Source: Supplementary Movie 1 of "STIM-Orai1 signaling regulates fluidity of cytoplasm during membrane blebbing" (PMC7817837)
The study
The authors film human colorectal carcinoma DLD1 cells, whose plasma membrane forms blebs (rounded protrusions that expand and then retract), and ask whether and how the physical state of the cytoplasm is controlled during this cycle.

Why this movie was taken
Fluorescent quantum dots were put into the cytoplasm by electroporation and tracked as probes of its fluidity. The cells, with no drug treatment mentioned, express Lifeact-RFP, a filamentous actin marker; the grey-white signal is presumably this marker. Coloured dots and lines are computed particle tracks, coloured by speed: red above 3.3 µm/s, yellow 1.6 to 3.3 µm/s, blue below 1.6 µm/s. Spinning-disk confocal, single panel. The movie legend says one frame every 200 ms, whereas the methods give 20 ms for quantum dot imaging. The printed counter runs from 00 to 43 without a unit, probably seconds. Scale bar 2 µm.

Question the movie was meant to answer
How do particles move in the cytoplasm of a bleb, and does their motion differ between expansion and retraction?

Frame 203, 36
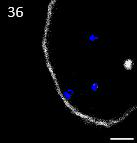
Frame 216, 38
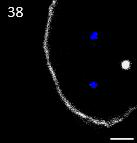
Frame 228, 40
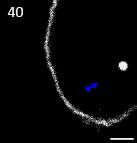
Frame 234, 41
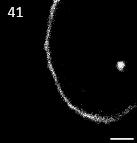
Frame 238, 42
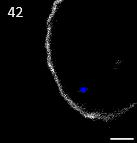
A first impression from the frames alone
Separate interior objects drift together toward the lower side cortex as that cortex starts moving inward. Seen: the deep clump drifts steadily toward the side wall, by roughly 0.8 µm between frames 216 and 242. The lower slow-class dot, with a tracking break, shifts about 1 µm the same way and slightly toward the bottom. The upper dot also moved toward the bottom before it was lost. Meanwhile the side wall creeps the opposite way and the bottom starts to rise. Inference: correlated drift of separated objects resembles movement of a connected cytoplasmic material, not independent diffusion. It is opposite to cytosol draining to the base along the side. Contraction or shear from the other wall, or internal mesh rearrangement, could drive it. Two or three objects are few, and the clump fades late.

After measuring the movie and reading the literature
Two objects drift sideways in one shrinking bleb
In one shrinking cell bleb, two of the three objects that could be followed slid about one micrometre toward the visible side wall while that wall crept the other way; the cause could not be tested because most of the bleb's boundary is out of view.

A bleb fills with fluid cytoplasm, rebuilds its actin cortex and is pulled back. The first reader saw separate interior objects moving together toward one wall as that wall moved toward them.

The decisive test, a three-dimensional view of all walls with a cell-body reference, cannot be run on this movie. The test of coupled motion could be run and went against coupling: with trends removed, clump and lower dot correlate at -0.20 and 0.15, though marker jitter makes this weak.

What is seen comes from one bleb. Two of three objects followable over frames 216-242 move toward the side wall. The clump moves 0.76 µm and the lower dot 1.2 µm sideways and 0.6 µm down, ending 1.16 µm from the cortex instead of 2.69 µm. The dot's sideways shift is about four times its expected jitter, estimated from one short track. The wall moves 0.25 µm inward and the floor rises 0.62 µm, so this is not whole-image drift.

Much speaks against "together". The third object, the upper dot, moves 1.3 µm toward the bottom, not the side. The lower dot pauses while the clump moves, and a dot beside the wall stayed still over the few frames it was tracked. Clump drift and wall creep both began before frame 203. Most of the clump's shift comes as it speeds up and leaves focus. After frame 242 the lower dot reverses, and one of two other dots moves inward with the wall.

My explanation, about even odds, is that contents are displaced by uneven retraction of a boundary out of view. That cause is untested. One bleb in Movie 5 offers a loose precedent: the ER slides about a micrometre sideways as the opposite wall sweeps in. There, however, the near wall moved slightly outward, and ER is not a free tracer. A connected gel and a viscous fluid would both give such drift.

The paper does not describe it. Figs. 1 and 3 centre and pool the trajectories, Fig. 4a shows ER without comment on direction, and convection is treated as something to minimise. The nearest paper I opened shows that cortical shape change accounts for flow in starfish oocytes; flow into germ-cell blebs as other regions retract is also known. What is left as new is two drifting objects in one retracting bleb, an ordinary consequence of a shrinking compartment.

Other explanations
1. Connected gel or mesh inside the bleb moving as a unit (the reader's reading), about 15%. For: slow blue-class dots stay local; the same lab reports an actin mesh in retracting blebs. Against: no detrended correlation, one object pauses while another moves, directions differ by about 60 degrees. Viscous flow would give the same drift, so drift cannot show connection. Not separable here.

2. Cell-body material or a neighbouring region pushing into the bleb, or cell rotation, about 15%. For: motion is away from the probable base at upper right, judged only from old cortex in frames 1-5. Against: nothing direct; no cell-body reference in view, so untested.

3. Independent diffusion, tracking breaks and selection of few objects, about 15%. For: only 2 of 3 objects agree, the lower dot has a tracking gap, the upper dot a possible linking switch. Against: the clump's smooth one-way path and the roughly 4 sd shift of the lower dot.

4. Focus change making the clump's centroid appear to move, about 5% as the whole story. For: it fades as it moves fastest. Against: it drifted for over 30 frames at full brightness.

5. Stage drift of the whole image: excluded, walls and objects move oppositely.

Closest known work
Nearest: PMC6264906 (opened, keyword passages): cytoplasmic flow in starfish oocytes is fully predicted from cortical shape change with a Newtonian Stokes model. Same: interior moves because the boundary contracts. Differs: oocyte, not a bleb. Left as new: only an example of two drifting objects in one retracting bleb, without a tested cause.

PMC6391022 (opened): flow vectors in zebrafish germ cells show cytoplasm entering inflating blebs as distant regions retract. Differs: inflation, not the inside of a retracting bleb.

PMC5155589 (opened): particles in Acanthamoeba are swept in one direction with the moving cell. Differs: whole-cell locomotion.

PMC13008352 (opened): poroelastic cytoplasm with flows over microns and seconds. Differs: imposed pressure or indentation.

PMC13083957 (opened): same lab; mesh present in retracting blebs, quantum-dot mobility falls. Differs: no displacement field in the passages read.

PMC4632591 (opened): bleb retraction model; leaves cytosol hydrodynamics as future work.

PMC5364406 (abstract only): two mobility populations of cytoplasmic quantum dots.

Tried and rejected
Duplicate frames: none found. Whole-image drift: rejected. Tight clump-dot coupling: not supported, correlations -0.20 and 0.15 over 25 frames with marker jitter of about 1 px. Drift starting when the wall starts moving: rejected, both precede frame 203. Raw localisation of the dots: mostly impossible, overlays cover them and compression leaves marks beside them. Continuation after 242: lower dot reversed, (79.3,90.3) to (80.1,81.1), and one of two other dots moved with the wall, so convergence is brief. Automated Movie 6 measurement printed nothing and was not used. Clump distance to nearest cortex did not shrink, 4.61 to 4.87 µm from 216 to 241, because it is far from every wall.

